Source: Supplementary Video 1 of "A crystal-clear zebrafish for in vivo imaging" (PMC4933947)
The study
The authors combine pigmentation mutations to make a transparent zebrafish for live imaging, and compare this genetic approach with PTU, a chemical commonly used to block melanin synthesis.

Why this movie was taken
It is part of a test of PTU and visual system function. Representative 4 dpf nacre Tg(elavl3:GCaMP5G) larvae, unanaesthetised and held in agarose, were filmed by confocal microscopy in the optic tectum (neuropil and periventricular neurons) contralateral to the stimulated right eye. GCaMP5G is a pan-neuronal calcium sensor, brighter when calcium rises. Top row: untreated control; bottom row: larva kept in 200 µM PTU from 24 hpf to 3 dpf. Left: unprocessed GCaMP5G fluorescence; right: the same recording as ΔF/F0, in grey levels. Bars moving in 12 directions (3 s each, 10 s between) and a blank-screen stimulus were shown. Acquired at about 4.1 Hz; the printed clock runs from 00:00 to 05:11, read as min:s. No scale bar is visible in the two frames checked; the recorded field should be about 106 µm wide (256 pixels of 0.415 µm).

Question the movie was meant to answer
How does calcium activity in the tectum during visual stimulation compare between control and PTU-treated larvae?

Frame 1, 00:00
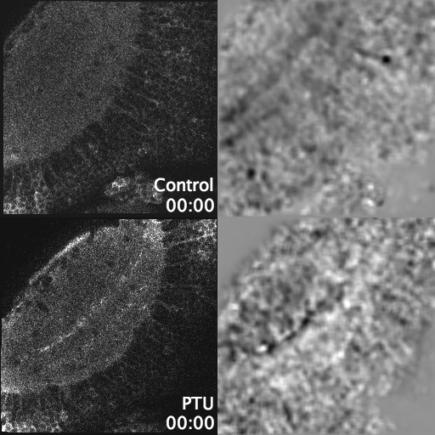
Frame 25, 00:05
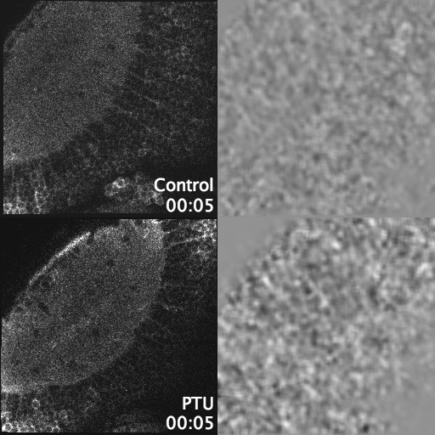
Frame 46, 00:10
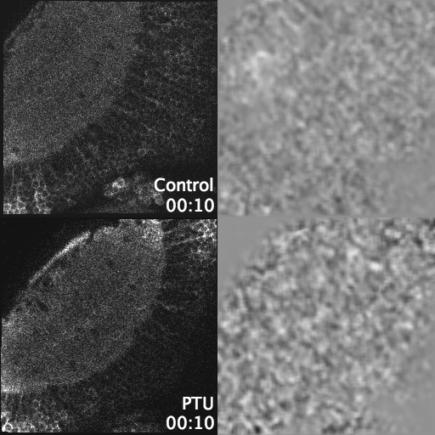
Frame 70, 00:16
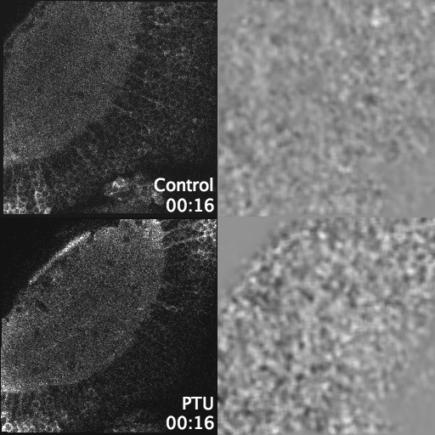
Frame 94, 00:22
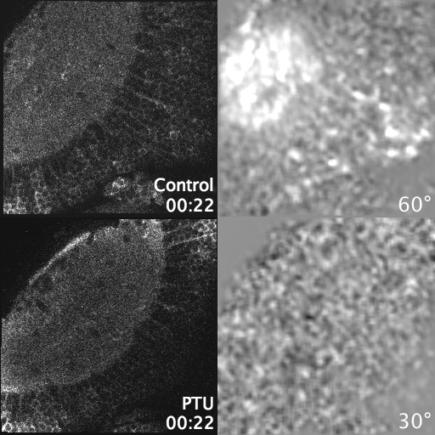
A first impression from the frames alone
Both tecta show a lamina-shaped signal at recording onset, possibly a response to the laser. Seen: in frame 1 a diagonal row of bright puncta marks one PTU neuropil lamina, yet that line is dark in ΔF/F0. The control ΔF/F0 also has dark diagonal streaks in its outer neuropil. By 00:05 both are largely gone from ΔF/F0. Inference: if the reference includes the next frames, the dark lines mean calcium rose further just after frame 1 in a specific layer in both fish. That would be a light-on response preserved in the PTU larva, so the visual loss would not be complete blindness. Fast bleaching, settling of focus or the reference calculation could also produce it.

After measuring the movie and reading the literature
PTU-treated fish tectum still signals at recording start
In one untreated and one PTU-treated fish, thin layers of the visual brain show a brief calcium signal when the recording starts, so the treated fish's visual brain is not silent, although whether light itself causes the signal is untested.

What cannot be tested comes first: there is one onset per fish, no frame before the first, no eye block and no separate control of laser and screen. The cause is therefore inferred.

The signal itself is real, in 2 of 2 fish. In the untreated larva the laminae are at baseline in frame 1, about 47% brighter by frame 4, then decay in about 1 s. A periventricular neuron and its neurite light up too. On a template built only from frames 7 and 10, frame 4 scores 264, and 0 of 404 later frames exceed it. Bars still reach 143, so some of the same tissue answers bars.

In the PTU larva one lamina is 57% above later baseline in frame 1 and 64% in frame 4, fading over about 4.5 s. Two deeper laminae are brightest in frame 1 and fade faster. Held-out frames 1 and 4 score 374 and 430 against a later maximum of 118. This explains the odd ΔF/F0 picture: the lamina that rose is dark, those already falling are bright.

Bleaching and focus are poor main explanations: the control rises first, neighbouring laminae differ, the rim and top-right cells vary by 6% or less and shift is 0.2 px or less. Against this, the PTU field dims about 8%, its SPV about 10%, and early texture is slightly less like later texture even in static cells, so some bleaching or small axial drift remains.

The interpretation is partly supported. Light onset best fits the control: the 488 nm laser is visible, and the authors waited 60 s for adaptation in the retina but state no such wait here. For PTU the evidence is weaker. All its lamina bands are already raised in frame 1, when the control is flat, so some signal probably predates the scan. Only 1 of 3 laminae then rises.

What follows is narrow: in this PTU larva the tectum is not silent and the sensor works. Its laminae show no bar response in 13 epochs. Six later patchy events occur; 2 of 6 fall during or 1.4 s after bars, so they are not clearly spontaneous. Clock and Methods disagree on stimulus timing, so decay times are provisional.

Figure 2 and the supplement do not report the onset signal, and the two-epoch criterion would exclude it. The nearest opened paper, PMC4548223, shows neuropil responses to light and dark flashes without PTU. The decisive test is repeated laser onsets after timed darkness, in PTU, crystal and eyeless larvae.

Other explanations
1. Bleaching or photoswitching. For: PTU signal mostly declines; whole field falls about 8% and SPV about 10%. Against: control rises first; rim and top-right cells within 6%; neighbouring laminae differ several-fold; main lamina rises while deep ones fall. Sole cause 0.05; a diffuse contribution in PTU is likely.
2. Focus settling. For: early texture correlation is slightly lower even in static regions (cells 0.90-0.94 against about 0.97). Against: shift 0.2 px or less, and the lamina changes far more (0.65 to 0.83). Small axial drift is not excluded; as the main cause 0.07.
3. Baseline calculation. Explains the sign of the frame 1 ΔF/F0 picture, not the raw signal. 0.03 for the whole.
4. Spontaneous coincidence. For: control has an off-stimulus event at 3.6 s; PTU has 6 later events. Against: PTU events viewed are local patches, not laminae; 0 of 404 later frames match in either fish; both fish coincide at time zero. 0.1.
5. Projector coming on rather than laser. Not separable; 0.25 to 0.3.
6. PTU only: dark activity that light turns off. For: frame 1 already high, deep laminae falling. Against: main lamina rises slightly; earlier laser preview would look the same. 0.3.

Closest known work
Nearest: PMC4548223 (opened, passages). Same: red light and dark flashes drive the larval zebrafish tectal neuropil for seconds. Different: 7 dpf, GCaMP-HS, two-photon, whole-neuropil ROI, no PTU.
PMC4933947 (source, opened): states that the retina needs time to adapt to the multiphoton laser; no tectal onset result.
PMC7955152 (opened): blue/green light gives mostly Off responses in the zebrafish brain, which makes an off-type or dark-active signal plausible.
PMC4674658 (opened): tectal laminae carry distinct retinal inputs; no onset signal in passages read.
PMC5702351 (opened): same 488 nm setup and sensor; no adaptation note in passages returned.
PMC7390641 (opened): 488 nm light-sheet, stimulus 10-30 s after recording starts; no onset signal in passages read.
PMC3384602 (opened): PTU shrinks eyes, retinal cell counts unchanged; no tectal imaging in passages read.
PMC10030118 (opened): spontaneous tectal bursting, like the PTU patches.
PMC3898612 (opened): no passages returned, not informative.
LEFT AS NEW: laminar activity at recording onset in one PTU larva with no bar response in those laminae, slower than in the untreated larva. Ten title/abstract searches found no such report; not an exhaustive search.

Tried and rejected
Bleaching alone, lateral drift, baseline-only artefact. Bar responses in 4 PTU bands: 0 of 13 epochs each; no response after label end either. Recurrence of the onset pattern: 0 of 404 later frames in either fish. PTU trimmed differently from control: labels start at the same sampled frames in both panels in 13 of 13 epochs (my threshold had missed one faint 0° label). My earlier wording that PTU events were neuropil-wide and not locked to bars is withdrawn: the 4 viewed closely or in part are local or patchy, and of 6 events 1 falls within a stimulus and 1 comes 1.4 s after one. Finer sampling of the main movie: not available.

